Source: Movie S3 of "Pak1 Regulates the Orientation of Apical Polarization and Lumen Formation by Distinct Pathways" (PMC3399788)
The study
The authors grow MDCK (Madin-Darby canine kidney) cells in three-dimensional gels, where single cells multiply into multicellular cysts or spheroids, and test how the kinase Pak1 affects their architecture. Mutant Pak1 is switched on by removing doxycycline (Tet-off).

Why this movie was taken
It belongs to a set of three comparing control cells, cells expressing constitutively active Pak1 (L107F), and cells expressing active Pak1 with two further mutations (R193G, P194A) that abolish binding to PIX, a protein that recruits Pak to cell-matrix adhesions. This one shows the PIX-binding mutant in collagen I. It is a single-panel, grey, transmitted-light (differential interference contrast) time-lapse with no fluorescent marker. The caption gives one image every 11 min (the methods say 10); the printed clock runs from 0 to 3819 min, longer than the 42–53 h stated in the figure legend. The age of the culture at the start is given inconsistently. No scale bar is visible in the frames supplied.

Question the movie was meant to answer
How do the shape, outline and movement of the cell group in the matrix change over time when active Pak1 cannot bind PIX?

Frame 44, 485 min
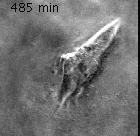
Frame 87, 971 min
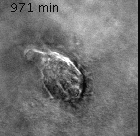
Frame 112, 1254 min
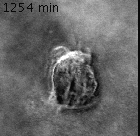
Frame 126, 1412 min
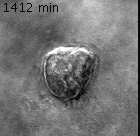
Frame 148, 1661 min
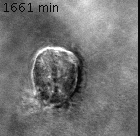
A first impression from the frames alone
A cell-sized sphere hangs from the group by a narrow neck for hours, then appears to be taken back. Seen: the corner that carried a thin spike at 542 min is a rounded lobe by 644 min. From about 757 to 870 min it is a smooth sphere joined by a narrow neck. It becomes fainter by 971 min, a small knob at 1084-1197 min, swells briefly as a shoulder lobe at 1254-1276 min, and joins a continuous outline by 1333 min. Known: ordinary blebs retract within minutes, and extruded epithelial cells usually do not return. Inference: this could be a reversible, incomplete detachment in which active Pak1 loosens a cell but junctions hold and pull it back. The companion group with PIX binding sheds pieces, so this may be the step where the two conditions part. Focus could account for some of the fading, and the late shoulder lobe may not be the same object.

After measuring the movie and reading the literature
Round lobe hangs by a neck, then retracts
In one group of kidney cells carrying a mutant active Pak1, one smooth ball on a narrow neck stood out for about two and a half hours, then shrank to a knob and disappeared into the outline without visibly breaking off; the movie cannot show whether it was a whole cell or only a swollen part of one.

What cannot be tested comes first. The movie is one unlabelled transmitted-light view with no stack described. Whether the ball has a nucleus, whether a junction spans its neck, and whether Pak1 or PIX matters cannot be determined here.

The object is real, once, in one group. The corner opposite the long spike is angular and spiky until about 576 min. As the spikes disappear and the group rounds up, that corner swells (632 min), and from about 757 min it is a smooth ball on a narrow neck. Its radius is 8.2-9.5 px until 870 min and about 6 px by 1028-1050 min. Its upper contour runs unbroken into the group. The knob stays on that corner until 1163 min, then is lost into the outline. The bulge at 1231-1288 min is broader, in a different place, and cannot be equated with the ball. No second necked ball is seen later.

Focus explains only part. While the ball's rim faded, the group's rim stayed sharp, so the whole field did not defocus; but the ball's rim gradient stayed low at the end too, so local tilt may exaggerate the shrinkage.

The ball is smoother than the group but not featureless. At roughly 22 µm it is large for a bleb, yet it shrinks by about two-thirds in apparent volume while still outside. I favour a swollen part of a cell draining back, at about 50%, over a whole cell returning, at about 32%.

In the PIX-binding movie a ball also hangs on a neck at about 260-406 min. Its neck widens, it remains a rounded end until about frame 58, and it later joins the outline. It has dark contents like the pieces that leave, which counts against a simple bleb. Of three lobes followed there, one rejoined and two detached. The control shows none in sampled frames. With one group each, these counts cannot show that the two conditions part at this step.

The source paper prints the lobe in Figure 4C at 768 min, near an arrow whose legend speaks of transient filopodia-like protrusions. It reports that the PIX mutant abolishes detachment and that CA-Pak1 spheroids have rounded protruding areas, often cells, but not this return. Reintegration of rounded epithelial cells (PMC8496789) and large persistent blebs (PMC9337749, PMC4328143) are known. What is left as new is one example, of modest interest.

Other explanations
1. Whole cell bulging out and taken back (first reader), about 32%. FOR: cell-scale size; in CA-Pak1 spheroids such bulges often are cells, with nuclei in Fig 1E; the S2 ball rejoined. AGAINST: shrinkage to a knob while still outside is not expected of an intact cell in plane, unless it squeezes back or leaves the plane. No nucleus or junction marker.
2. Movement out of the imaged plane as the main cause of the fading, about 15%. FOR: rim gradient falls to 18 and 15; no z-stack. AGAINST: the group's rim stays sharp; a reduced rim is still traceable at frames 92-94 and stays on the same corner.
3. Dying cell or debris, about 3%. AGAINST: no fragments or residue; the group grows afterwards. No death marker.
4. Mitotic rounding: low. AGAINST: over 2 h without division into two bodies.
Claim that this is the step where PIX-binding and PIX-mutant conditions part: not supported. Return is seen in 1 of 1 necked balls in S3 and 1 of 3 followed lobes in S2; detachment in 0 of 1 and 2 of 3. Too few, from one group each, to compare.

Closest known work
PMC3399788 (source, opened): prints this lobe in Fig 4C and reports rounded protrusions and non-detachment; its return is not discussed.
Nearest opened in mechanism: PMC8496789 (passages). Zebrafish peridermal cells that round up and project out without MyoVb are retained and reintegrated, with Grhl3 and E-cadherin; it cites Drosophila reintegration by Neuroglian and Fasciclin-2. Same: rounding, then return. Differs: in vivo sheet, identified cells, different genetics.
PMC9337749 (passages): bleb review; growth in tens of seconds, then retraction, plus large blebs that do not retract during migration. Single migrating cells.
PMC4328143 (passages): reversible stable-bleb cells under high contractility. Zebrafish progenitors, not an epithelial cluster.
PMC4522647 and PMC8253594 (abstracts only): single large leader bleb in confined cancer or melanoma cells.
Left as new: one example of an hours-long necked ball on an MDCK group in collagen that shrinks and returns. Not found in my searches, which cover open titles and abstracts only.

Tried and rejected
Automatic circle fit: unstable; replaced by rim radius around hand-placed centres. Whole-group segmentation and solidity for comparing movies: fails late in the main movie (area falls while the group visibly grows), not comparable between optics; not used. Corner drift: right corner inconsistent with the left (up to 9 px at frame 95); only the left is quoted. Whole-field defocus, frozen frames and drift rejected as explanations; local tilt could not be rejected. My first statement that the S2 ball simply came back was narrowed after viewing frames 36-132: it stays a rounded end to about frame 58 and rejoins differently.

